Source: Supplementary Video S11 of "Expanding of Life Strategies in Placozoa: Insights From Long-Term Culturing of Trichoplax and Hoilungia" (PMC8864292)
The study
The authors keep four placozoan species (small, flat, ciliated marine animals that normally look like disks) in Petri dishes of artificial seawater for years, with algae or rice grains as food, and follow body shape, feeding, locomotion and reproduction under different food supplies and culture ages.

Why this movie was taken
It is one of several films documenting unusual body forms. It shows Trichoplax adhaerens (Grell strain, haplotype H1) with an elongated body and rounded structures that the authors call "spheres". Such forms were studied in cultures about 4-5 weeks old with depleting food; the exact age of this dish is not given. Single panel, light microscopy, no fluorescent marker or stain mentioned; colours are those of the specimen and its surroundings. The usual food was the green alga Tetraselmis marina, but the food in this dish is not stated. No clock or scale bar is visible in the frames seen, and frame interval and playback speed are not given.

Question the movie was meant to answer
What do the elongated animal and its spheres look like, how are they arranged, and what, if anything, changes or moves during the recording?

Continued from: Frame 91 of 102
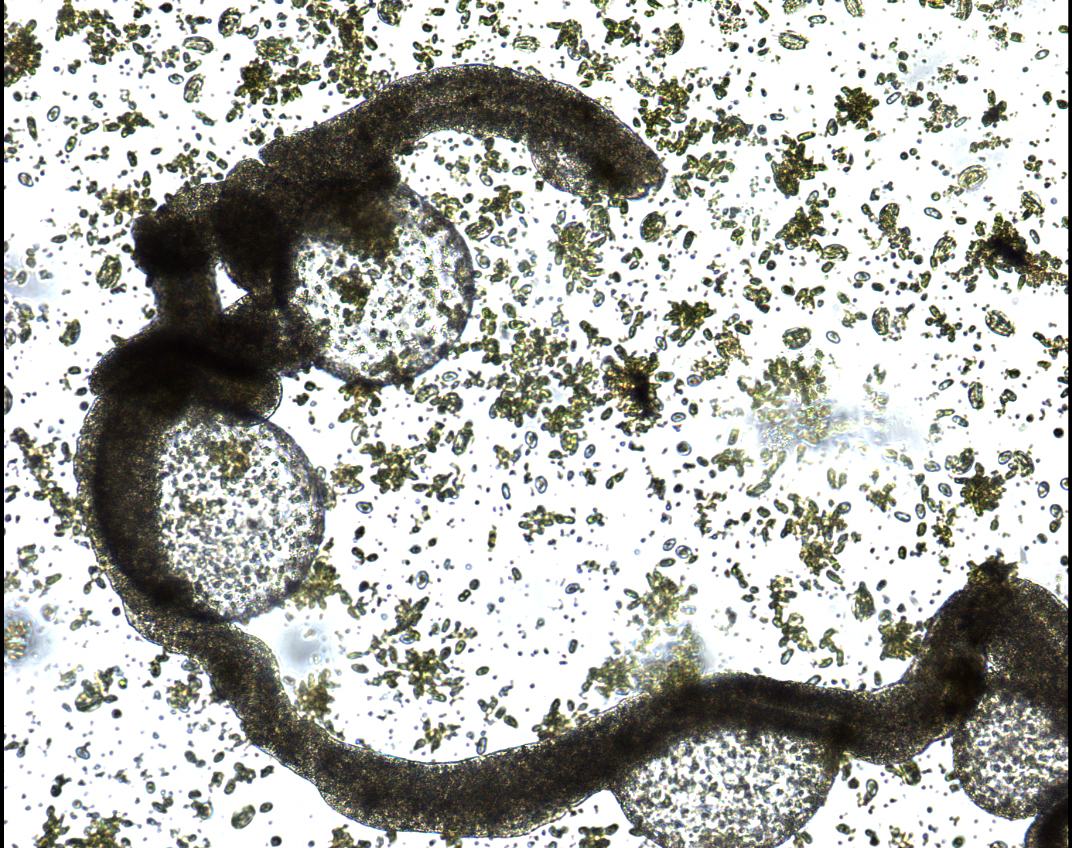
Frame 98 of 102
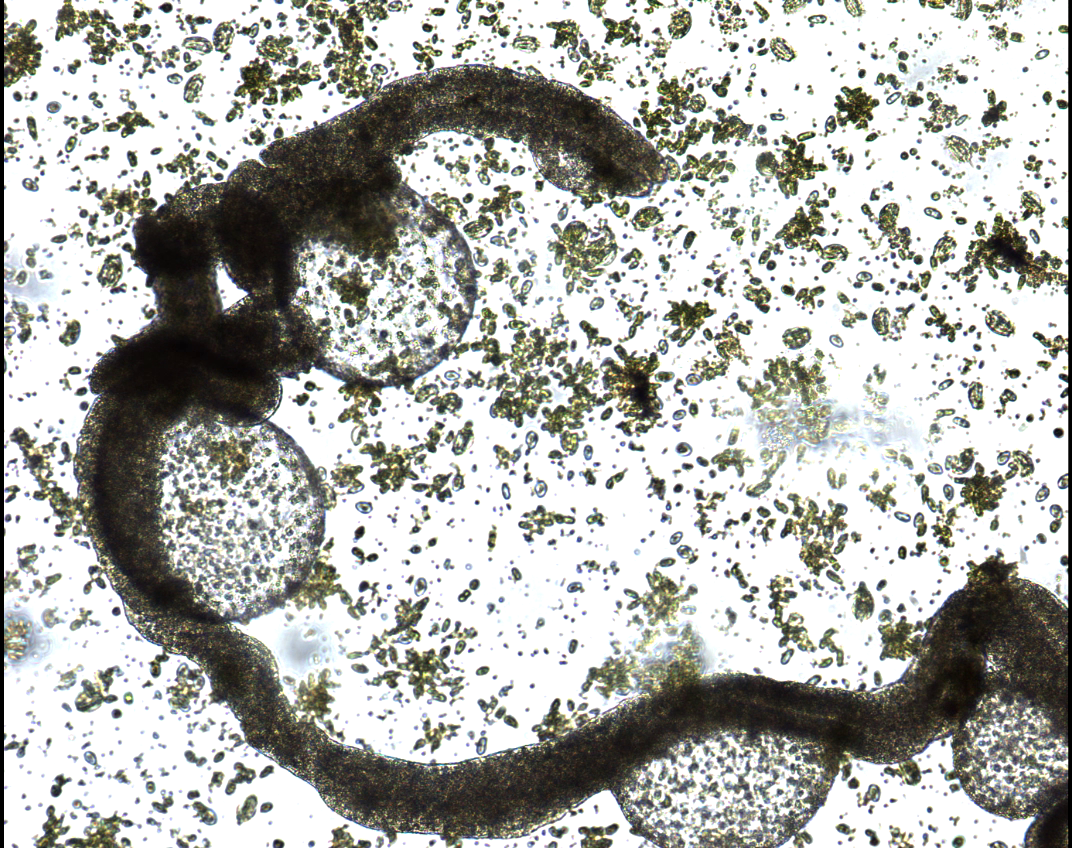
The animal keeps swinging its end outward. The outer flank advances again and the inner margin follows, while the corner rounds and the lobes along the lower edge become more distinct, with a crease running back between them. The body still does not unfold, and slow turning of the arm with small changes at its margin fits ciliary traction, local contraction or both.

A slender oval body comes to lie against the outer corner of the tip and becomes partly hidden behind it. It is longer than the algae and arrived under its own power, so it is probably another of the protists and not a captured food cell; it shows no sign of lysis.

The other large oval cells continue independently. One crosses the upper side of the algal cluster below the tip, then settles into the cluster and deforms it. Its neighbour beside the tip turns to a narrower profile, and a rounded one arrives at a more distant clump late in the interval.

The first sphere shifts outward with the fold, and the clumps seen in it do not follow. All the spheres stay attached, so nothing suggests release so near the recording's end.

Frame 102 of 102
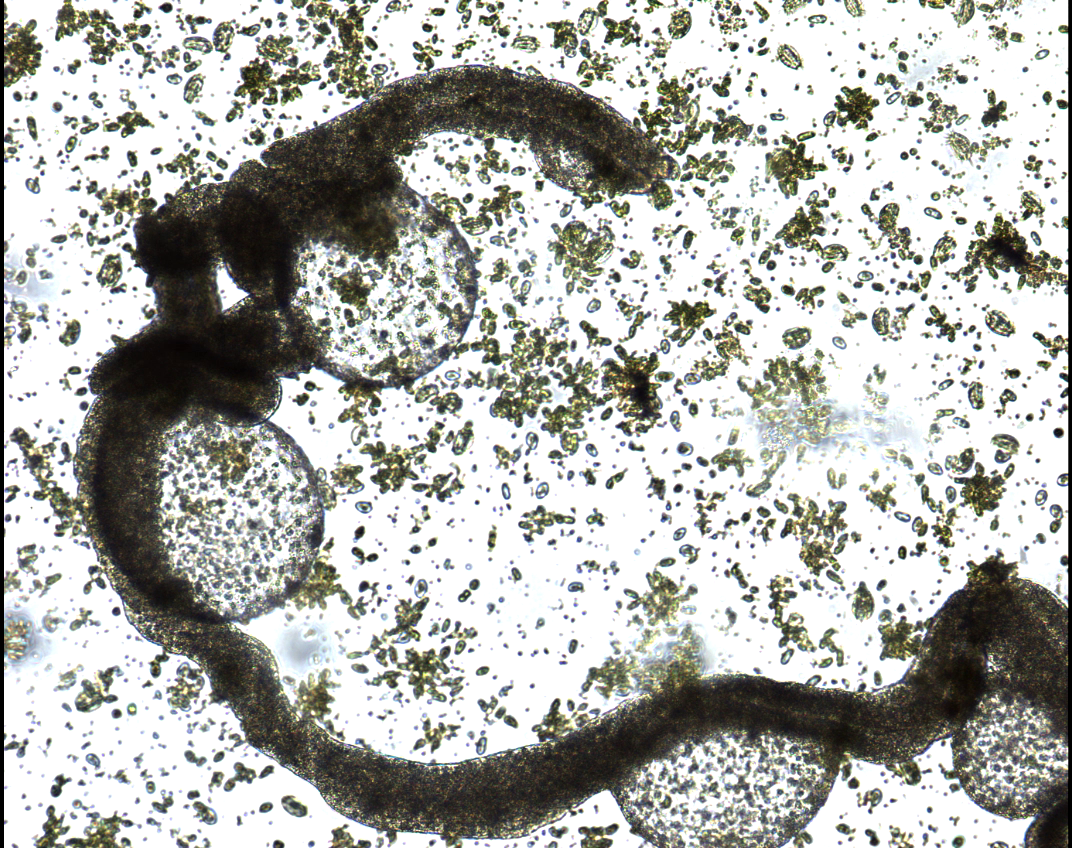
The animal ends the recording with its end still swinging outward, faster than in most earlier intervals. The outer lobe now overlaps the protist lying at the corner, and the notch and crease behind that lobe deepen, so the margin is more divided at the end, not smoother. The inner margin follows the swing, while the folds and overlaps farther back barely change.

The protists move faster and independently. The large oval cell beside the tip lingers, then turns and moves up into the underside of the tip, reaching the notch, so two of them touch the animal at once, again without an obvious withdrawal. The rounded one at the more distant clump leaves toward the animal, doubles back and presses into the clump again. Bristle-like projections along one side of another oval cell resemble cirri, which supports the *Euplotes*-type reading.

The spheres stay attached, without convincing swelling, release or mixing of contents. Over this unknown duration they are stable parts of the body. The first has been carried outward past clumps that stayed fixed to the dish, so those clumps are probably algae seen through it. The spheres' origin, function and fate remain open.

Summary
Trichoplax normally glides as a flat ciliated disk and changes shape without muscles or neurons; epithelial contraction is a likely driver, while a role for fiber cells is unproven (PMC8639732). Here the animal keeps a long, folded ribbon with spheres against it. Its own movement is slow: the free end turns outward early (frames 1-13), almost holds (13-70), then swings outward steadily to the end (70-102), by roughly a fifth of the ribbon's width overall. Over the recording, the outer contour near the fold moves inward, and the first sphere shifts outward by about 7% of its diameter, mostly after frame 59, without growing. The far lower bend shifts slightly outward, mainly between frames 26 and 59, and the other spheres barely move. Ciliary traction, contraction or both could do this.

The tip also creases and smooths slightly, but its most striking changes coincide with ciliate-like protists passing under or over it: dark patches at the margin (26, 36, 59), a ragged point (66-71), a fuzzy bulge (79-84) and a dense patch farther in (85-87). No interval is given, so rates are unknown.

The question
The movie answers this partly. It shows arrangement clearly: from frame 1, a bent, overlapping ribbon carries at least four translucent, sharply bounded spheres along its length, two within the main bend and two farther along; parts of the animal probably lie outside the field. The two far ones look evenly speckled, while the first and, less so, the second also show coarse clumps. What moves is the free end, the nearby folds and the first sphere (1, 13, 70, 81, 91, 102), and, much faster, the protists. No sphere visibly forms, detaches or releases contents, and the first keeps its size to within a few per cent. The movie cannot show the spheres' origin, function or fate. In other, treated cultures, small budded spheres took about 8 hours from first sign to detachment (PMC6475577), so stability in a short recording would not rule out budding.

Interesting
First, the clumps in the first sphere stay fixed to the dish while its wall and many speckles move outward together. The clumps are therefore probably algae beneath a transparent sphere, not enclosed food, and the speckles probably belong to the sphere itself. A motile cell seen through the sphere (13-48) fits this. Confidence is moderate; focal sectioning, or washing algae away beneath the animal, would test it.

Second, the end arm swings outward while the outer contour at the fold moves inward, as if the arm turned about the bend and carried the first sphere with it. I am confident of the pattern, not the cause. Labelled cell outlines, flow-tracking beads and drugs against actomyosin or ciliary beating could separate contraction, traction and adhesion.

Third, large oval protists, probably *Euplotes*-like ciliates given ridges and bristle-like projections, repeatedly slip out of sight at the ribbon's edge, and one is not seen to leave after frame 87. The margin is therefore probably not sealed to the dish, and the animal shows no clear response. They could compete for food or clean debris. Identity is moderately likely, interaction unknown; sequencing them, side-view imaging, and comparing cultures with and without them would test this.

